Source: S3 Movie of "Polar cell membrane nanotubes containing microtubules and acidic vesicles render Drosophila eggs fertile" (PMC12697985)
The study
The authors examine the polar cells, a pair of specialised follicle cells at the centre of the border cell cluster, in late Drosophila oogenesis. They ask how these cells behave while the micropyle (the sperm entry structure of the eggshell) is being made, and what part the cytoskeleton plays.

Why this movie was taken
It is the untreated control (upd-Gal4; UAS GFP/UAS GFP) for movies in which Rac GTPases, regulators of actin, are disrupted in the polar cells. It shows a cultured stage 12 egg chamber in a single panel. GFP (green) is expressed specifically in the polar cells and fills them; grey is the transmitted-light image. Scale bar 20 µm. The caption gives a total of 2 h, played at 5 frames per second. The methods give one frame every 2 min, which does not fit 26 frames over 2 h, so the real interval is uncertain. No clock is visible in the two frames seen.

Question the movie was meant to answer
What happens to the shape and position of the GFP-labelled cells over time in a control egg chamber?

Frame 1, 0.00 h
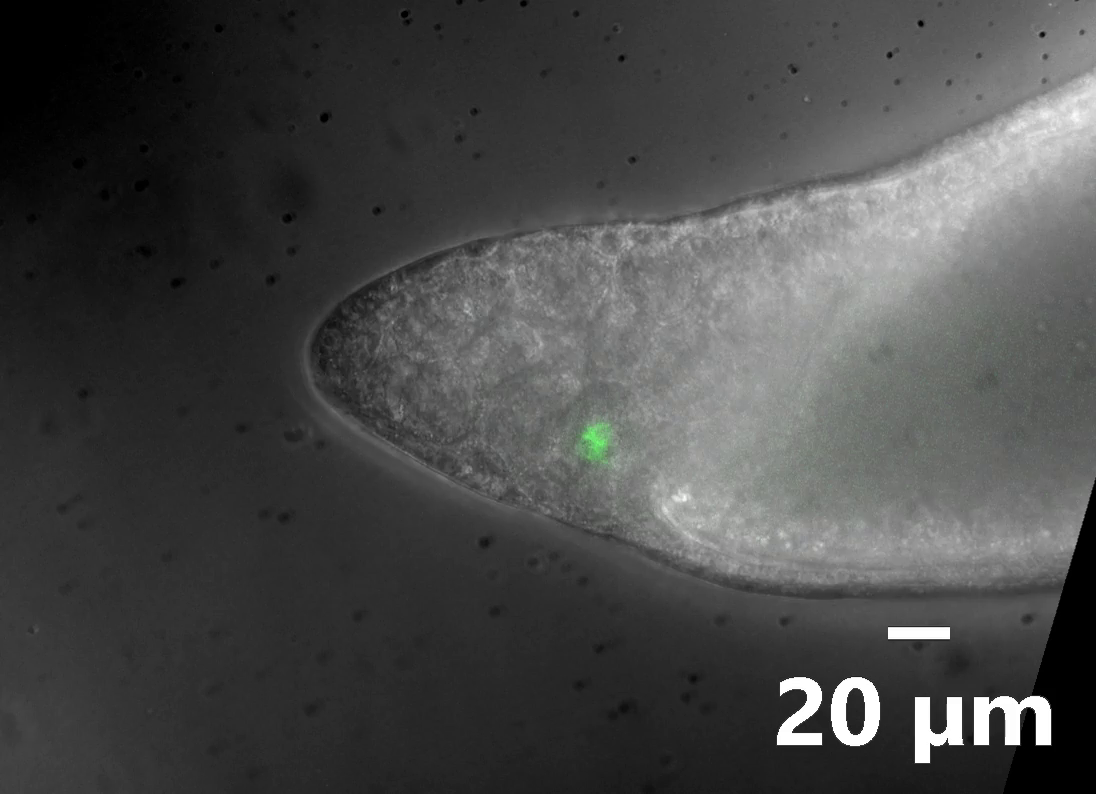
The two polar cells sit at the heart of the border cell cluster, now just ahead of the oocyte, where the micropyle will be built. From other work, they secrete Unpaired (Upd), which activates JAK/STAT signalling in neighbouring follicle cells and recruits the border cells that carry them between the nurse cells to the oocyte (PMC4938652). There, border and centripetal cells secrete eggshell that forms the micropyle, while polar cell processes are thought to keep its sperm channel open. Rac promotes branched actin assembly and protrusion, so this control sets the baseline for asking whether polar cell shape and position depend on it.

The chamber is late in oogenesis: the nurse cells, having emptied most of their cytoplasm into the oocyte, form a shrunken, granular anterior cap roughly 110 µm long, while the oocyte, optically dense with yolk, fills the posterior under its follicle epithelium. Upd-driven GFP is confined to one compact patch about 12 µm across, off the midline and still among the nurse cell remnants, nearly 30 µm in front of the oocyte's nearest corner. The space between is probably filled by border cells and nurse cell remnants. The pair cannot be resolved as two cells, and the unlabelled border cells are not distinguishable. The patch's edge is slightly ragged, but no long process is evident, so the polar cells are probably still rounded, before any major elongation; a process running out of focus could be missed.

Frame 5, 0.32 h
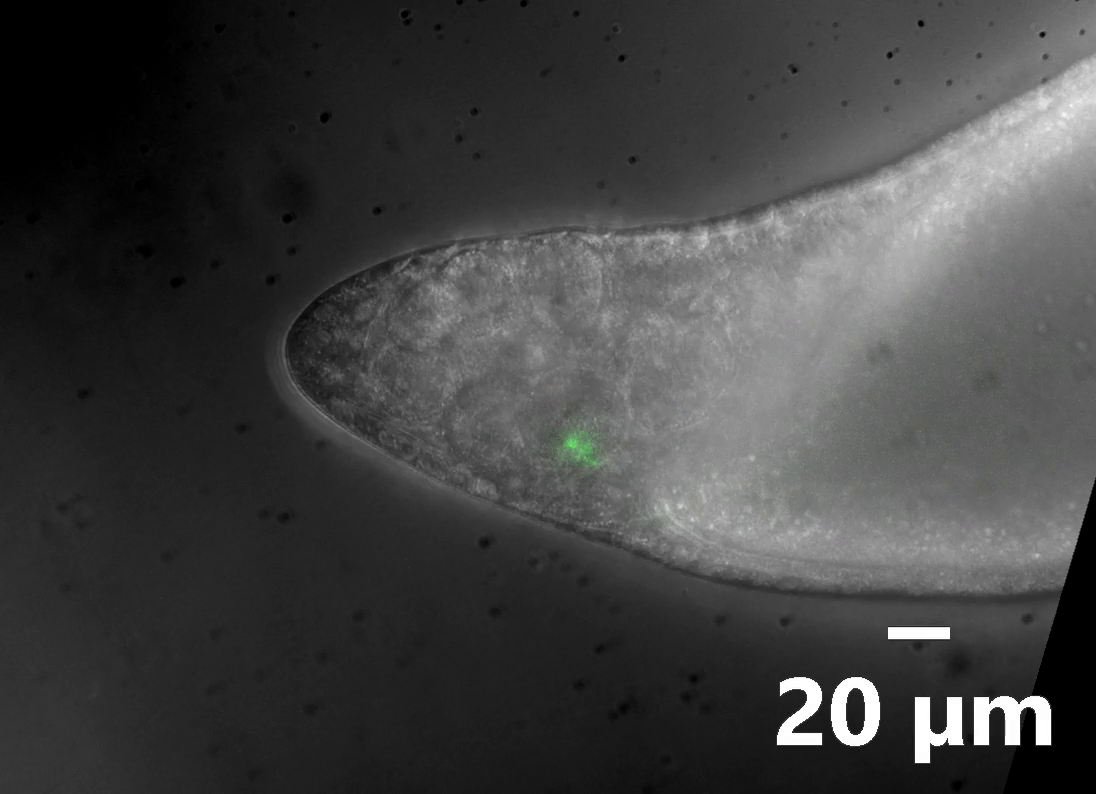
The polar cells are mainly being carried with the surrounding tissue, not migrating through it. The anterior tip advances steadily by about 9 µm and the GFP patch moves about 6 µm the same way, so its distance from the tip hardly changes, while debris in the medium stays put. The chamber also narrows slightly where the nurse cells meet the oocyte, so the anterior end is probably being drawn out or shifted. Contraction of the muscle sheath, tension in the follicle epithelium or settling of the chamber in culture could each do this.

The polar cells stay together as one compact patch until the latest frame, when its main body looks smaller and a short tail points obliquely back toward the oocyte. This could be an early polar cell protrusion, which Rac-driven actin assembly could power. However, nurse cell outlines have also changed sharpness, so a focus shift or rotation could equally reveal a different part of the pair. Sustained elongation is not yet established.

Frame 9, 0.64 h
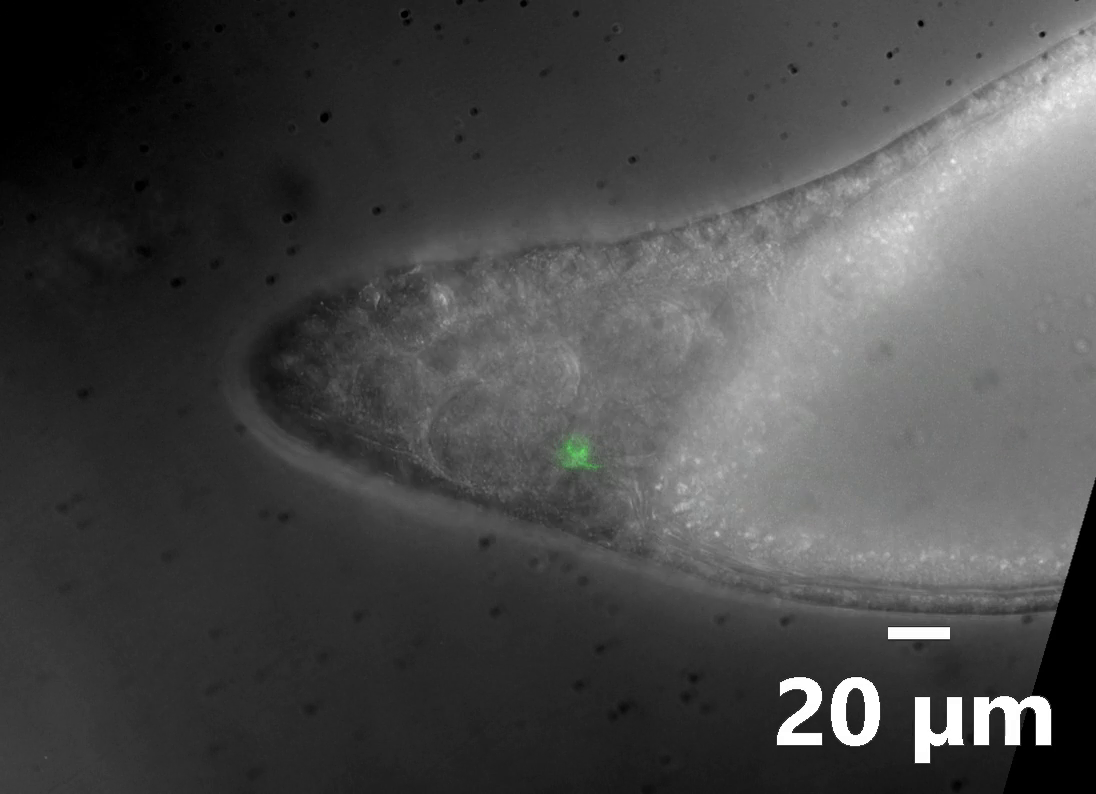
The polar cells largely hold their place beside the oocyte while the chamber changes shape around them. The anterior tip's blurred margin advances steadily by about 10 µm and both flanks of the oocyte move outward, together widening it by roughly 10 µm, yet the GFP patch shifts only about 3 µm, mostly sideways. This qualifies the earlier reading that they simply travel with the tip. They are probably anchored to the border cells or oocyte front while the oocyte broadens and the nurse cell cap is stretched or tilted. A focal shift early in the interval blurs the margin, briefly dims the GFP and reveals large rounded nurse cell nuclei or remnants, so some of the apparent lengthening and widening may be optical.

The short posterior tail, roughly 5 µm, remains through this shift, pointing toward the oocyte from a compact body about 10 µm across. That favours a real polar cell process, but it has not clearly lengthened, so the cells appear to be maintaining polarity rather than elongating. Fine bright lines between them and the yolk could be neighbouring follicle cells or forming eggshell, though neither is labelled.

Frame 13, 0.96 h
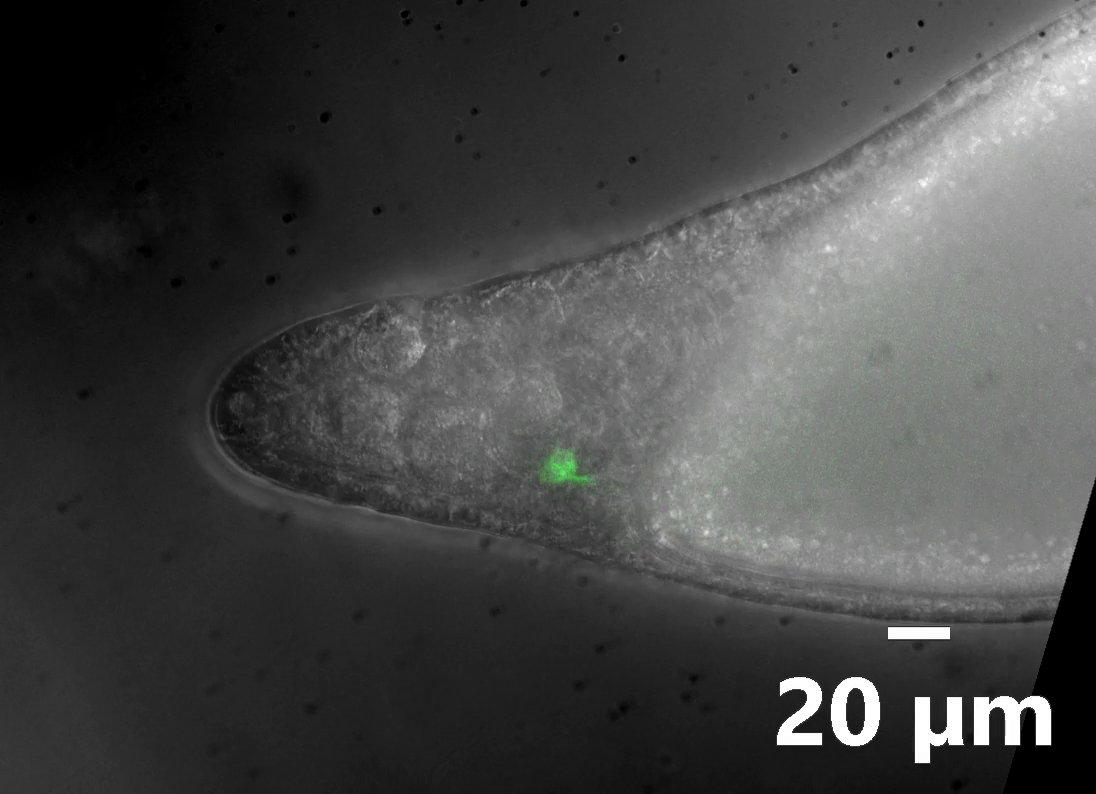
The polar cells are again being carried with the nurse cell cap, while probably maintaining or slightly extending their process toward the oocyte. The GFP-filled body moves about 6 µm forward and sideways, nearby nurse cell remnants move similarly, and the tip moves farther, about 15 µm. Displacement that grades away from the oocyte suggests that the cap is swinging and being drawn out, rather than that the polar cells are migrating. Their slight separation from the oocyte's anterior corner weakens my earlier suggestion of firm anchoring.

The process keeps its orientation through this movement and reaches roughly 11 µm from the body's centre, against about 9 µm before, clearest in the latest frame. Such persistence fits a real, polarised extension, which Rac-dependent actin could support, though actin is not labelled. GFP-channel background over the yolk rises too, so brightness may add apparent length. Nurse cell outlines become more granular, perhaps through degeneration, but focus also shifts.

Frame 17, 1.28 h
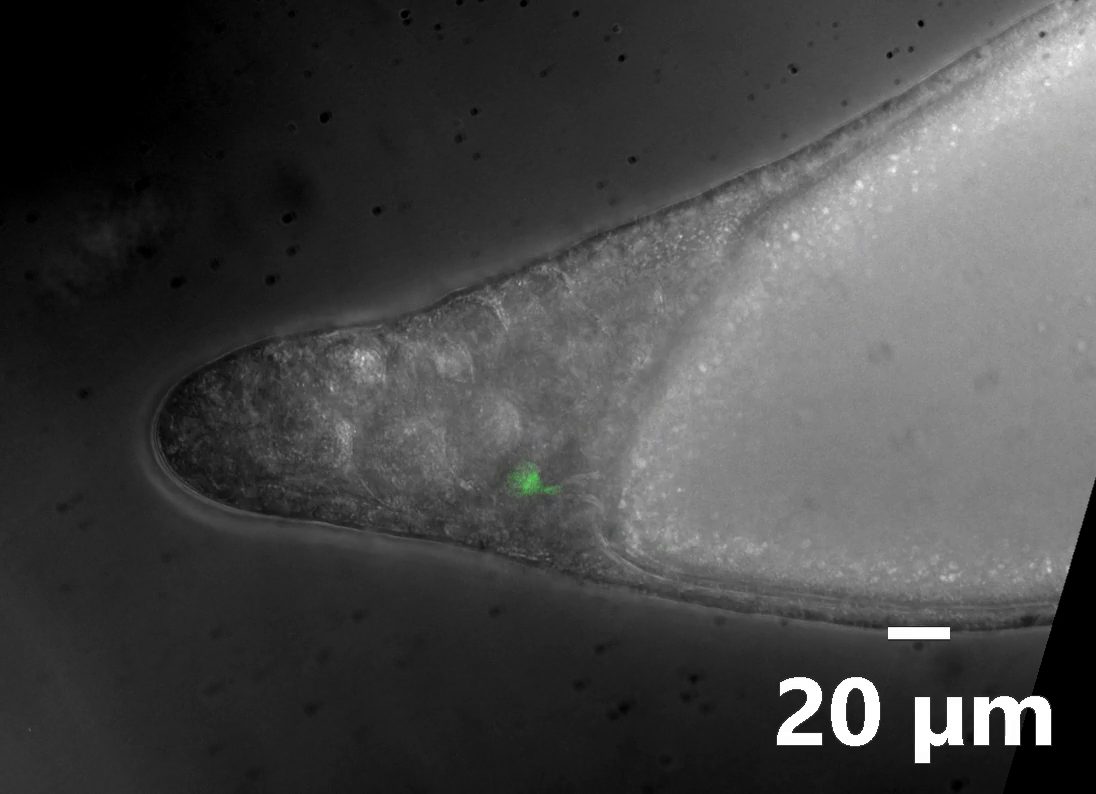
The polar cells now move with the oocyte front while their posterior process separates more clearly from the body and swings to face the oocyte. The GFP-filled body advances steadily by about 12 µm and the oocyte's anterior corner by roughly 11 µm, so the gap between them stays near 30 µm. This partly restores the anchoring idea I had weakened at 0.96 h: the pair probably remains coupled to the oocyte front through unlabelled neighbours while the whole anterior region shifts. The tip advances farther, about 20 µm, and the nurse cell cap narrows, so stretching or tilting continues.

The process reaches about 12 µm from the body's centre midway, against 11 µm at the start, and the part free of the body lengthens from about 5 to 6-7 µm. Its line to the body's centre becomes 10-15° less oblique, perhaps because the pair turns within the cluster as its surroundings move. At the end the process is dimmer and appears shorter, about 9-11 µm, perhaps from focus or bleaching, so growth is slight at most. A dark band now separates nurse cells from yolk, and fine curved lines lie between the process and the oocyte corner. These are possibly centripetal cells or forming eggshell, brought into focus rather than newly made.

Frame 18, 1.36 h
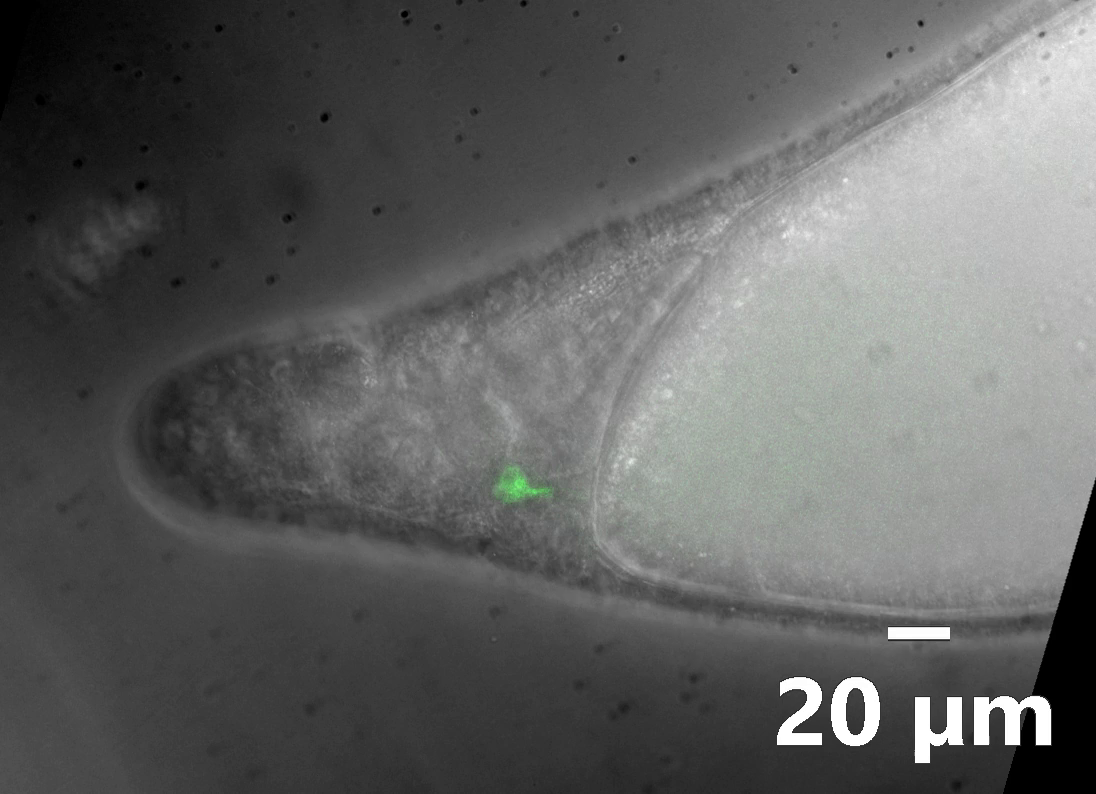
The polar cells keep their polarised shape, with a compact body and a thin process aimed at the oocyte. The process now reaches about 13 µm from the body's centre, against roughly 9-11 µm in the dim image just before and about 12 µm at 1.12 h. The step comes as the focal plane jumps: nurse cell outlines blur while the oocyte margin sharpens. More of an existing process has therefore probably come into view, and growth is not shown. GFP in the cells also brightens again, so the dimming at 1.28 h was mostly focus, not bleaching.

The body shifts about 4-5 µm forward with the tip, consistent with continued carriage by the surrounding tissue. The oocyte is now bounded by a smooth, continuous double contour between yolk and follicle cells, which the curved lines seen earlier probably belonged to. It is likely eggshell, vitelline membrane with or without chorion, newly in focus. The process stops about 13-14 µm short of it, so no contact with a forming micropyle is visible in this plane.

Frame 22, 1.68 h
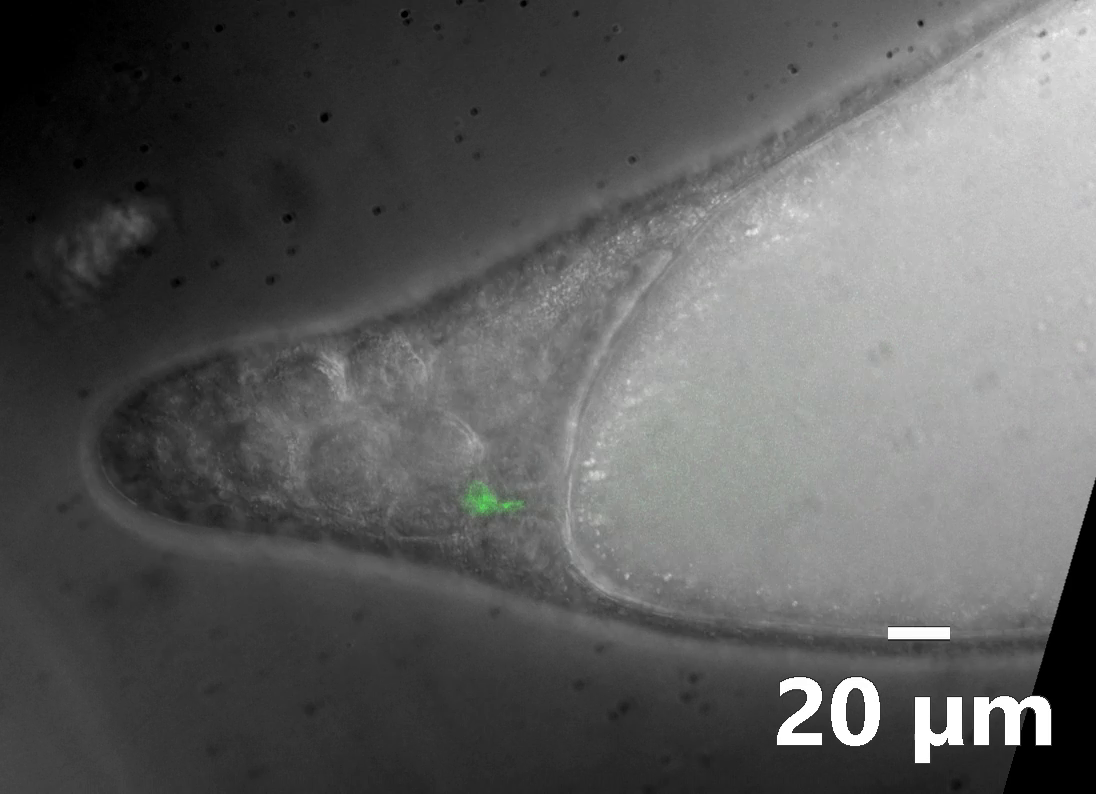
The polar cells ride forward with the front of a broadening oocyte while their process slowly lengthens. The GFP-filled body, the nurse cell tip and the oocyte front all advance by about 11-13 µm. The two flanks of the oocyte meanwhile move apart, each outward by roughly 7-8 µm. A chamber that swung or slid sideways as a unit would carry both flanks the same way, so the oocyte is more probably swelling or flattening and pushing its front, border cell cluster and nurse cell remnants ahead of it. Forward sliding of a tapered chamber could add to the widening. None of this needs polar cell migration.

The process gains about 1 µm, reaching roughly 14 µm from the body's centre, and the part free of the body grows from about 7 to nearly 9 µm. Its tip still stops roughly 14 µm short of the oocyte's eggshell contour, while the body falls slightly farther from that contour, so the process may be drawn out between a tip that keeps pace with the oocyte and a body that moves away. The gain is gradual and no focal jump interrupts it. Rounded nurse cell remnants sharpen nearby, one abutting the body. A fine unlabelled line spans part of the gap to the oocyte. It could be a border or centripetal cell boundary, or forming micropyle material, but nothing here distinguishes them.

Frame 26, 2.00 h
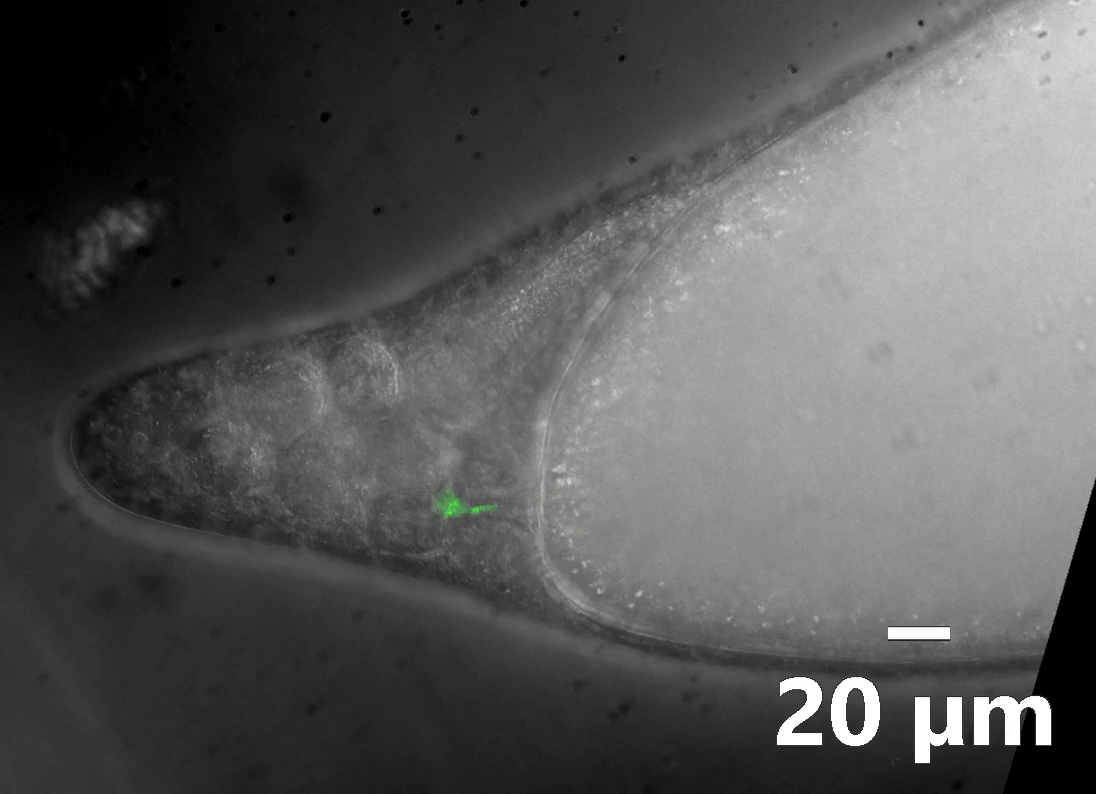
The polar cells are now elongating: the process toward the oocyte lengthens while the body behind it becomes smaller. Its tip comes to lie about 1 µm farther from the body's centre, 14-15 µm away, and the part free of the body grows from nearly 9 to about 11-12 µm as the body narrows from roughly 10 to 8 µm across. The process also looks thinner and straighter, and it stays distinct as GFP-channel background over the yolk disappears, so it is not a background effect. Cytoplasm probably shifts from body to process, though focus or tilt could exaggerate the smaller body. The tip remains 13-14 µm from the eggshell contour, so the process lengthens as the body draws away and not by closing on the oocyte, and contact with the eggshell is not seen.

The pair, the nurse cell tip and the oocyte front all shift by about 9-10 µm, supporting passive carriage rather than migration. Rounded outlines now clearer between the process and the oocyte are probably border or centripetal cells.

Over the whole movie, a compact patch comes to show a body with one oocyte-directed process. This is the control shape against which Rac disruption can be judged, though Rac's role is untested here.

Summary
The polar cells form a signalling pair at the border cell cluster's centre; other work indicates that their processes keep the micropyle's sperm channel open. At 0 h they appear as one compact GFP-filled patch. A short tail pointing toward the oocyte appears by about 0.32 h and persists at 0.64 h, about 5 µm long. Its tip lies about 9 µm from the body's centre at 0.64 h, 11 µm at 0.96 h, 12 µm at 1.12 h, 13 µm at 1.36 h, 14 µm at 1.68 h and nearly 15 µm at 2.00 h. The part free of the body reaches 11-12 µm as the body itself narrows. The process also swings from oblique to facing the oocyte.

The pair moves about 50 µm forward and sideways, mostly with nurse cells and oocyte, so this is probably carriage rather than migration. The anterior tip moves farther, about 80 µm, the cap narrows, and the oocyte's two flanks move apart, so the oocyte seems to broaden and push its front forward. A smooth contour, probably eggshell, becomes clear around the oocyte at 1.36 h. From then on the tip of the process stays 13-14 µm short of it.

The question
Partly answered. In this control, the labelled cells change from a compact patch (0 h) to a rounded body with one slender process directed at the oocyte (0.64, 1.36 and 2.00 h). The 2.00 h frame shows this shape best. They stay together near the oocyte front, and their large displacement follows the tissue. The lengthening is gradual, on both sides of the focal jump at 1.36 h, and another control chamber of this study lengthens its process in the same way over its 2 h movie, so growth is probably real. Its exact rate is less certain, because focus changes and the frame interval is uncertain. The movie does not resolve the two cells, show contact with a micropyle, or test Rac.

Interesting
1. One process is visible from a pair of cells. Both cells may contribute to a shared bundle, or one may lead. I am confident of a single visible process, but not of its origin. Labelling the two cells differently in mosaics, with z-stacks, would tell.

2. After 1.36 h the tip of the process keeps a nearly constant distance from the eggshell while the body recedes from it by 2-4 µm. The process may therefore be drawn out between a held tip and a moving body, instead of, or as well as, being pushed out by its own cytoskeleton. Confidence is moderate, because tilt could mimic this. Three-dimensional imaging with membrane markers, and laser cutting between border cells and oocyte, would test whether tethering helps draw out the process.

3. The oocyte's flanks spread apart, more than forward sliding of a tapered chamber explains, and the other control chamber does the same while its tip also moves about 80 µm. The oocyte may be swelling, through water uptake or remaining nurse cell transfer, and pushing its front forward against the polar cells; nurse cells are thought to have nearly finished emptying by stage 12 (PMC8228772). Confidence is moderate for the spreading and low for its cause, since flattening, rotation or focus could contribute. Volume measurements, altered medium osmolarity and a tracer injected into nurse cells would separate these.

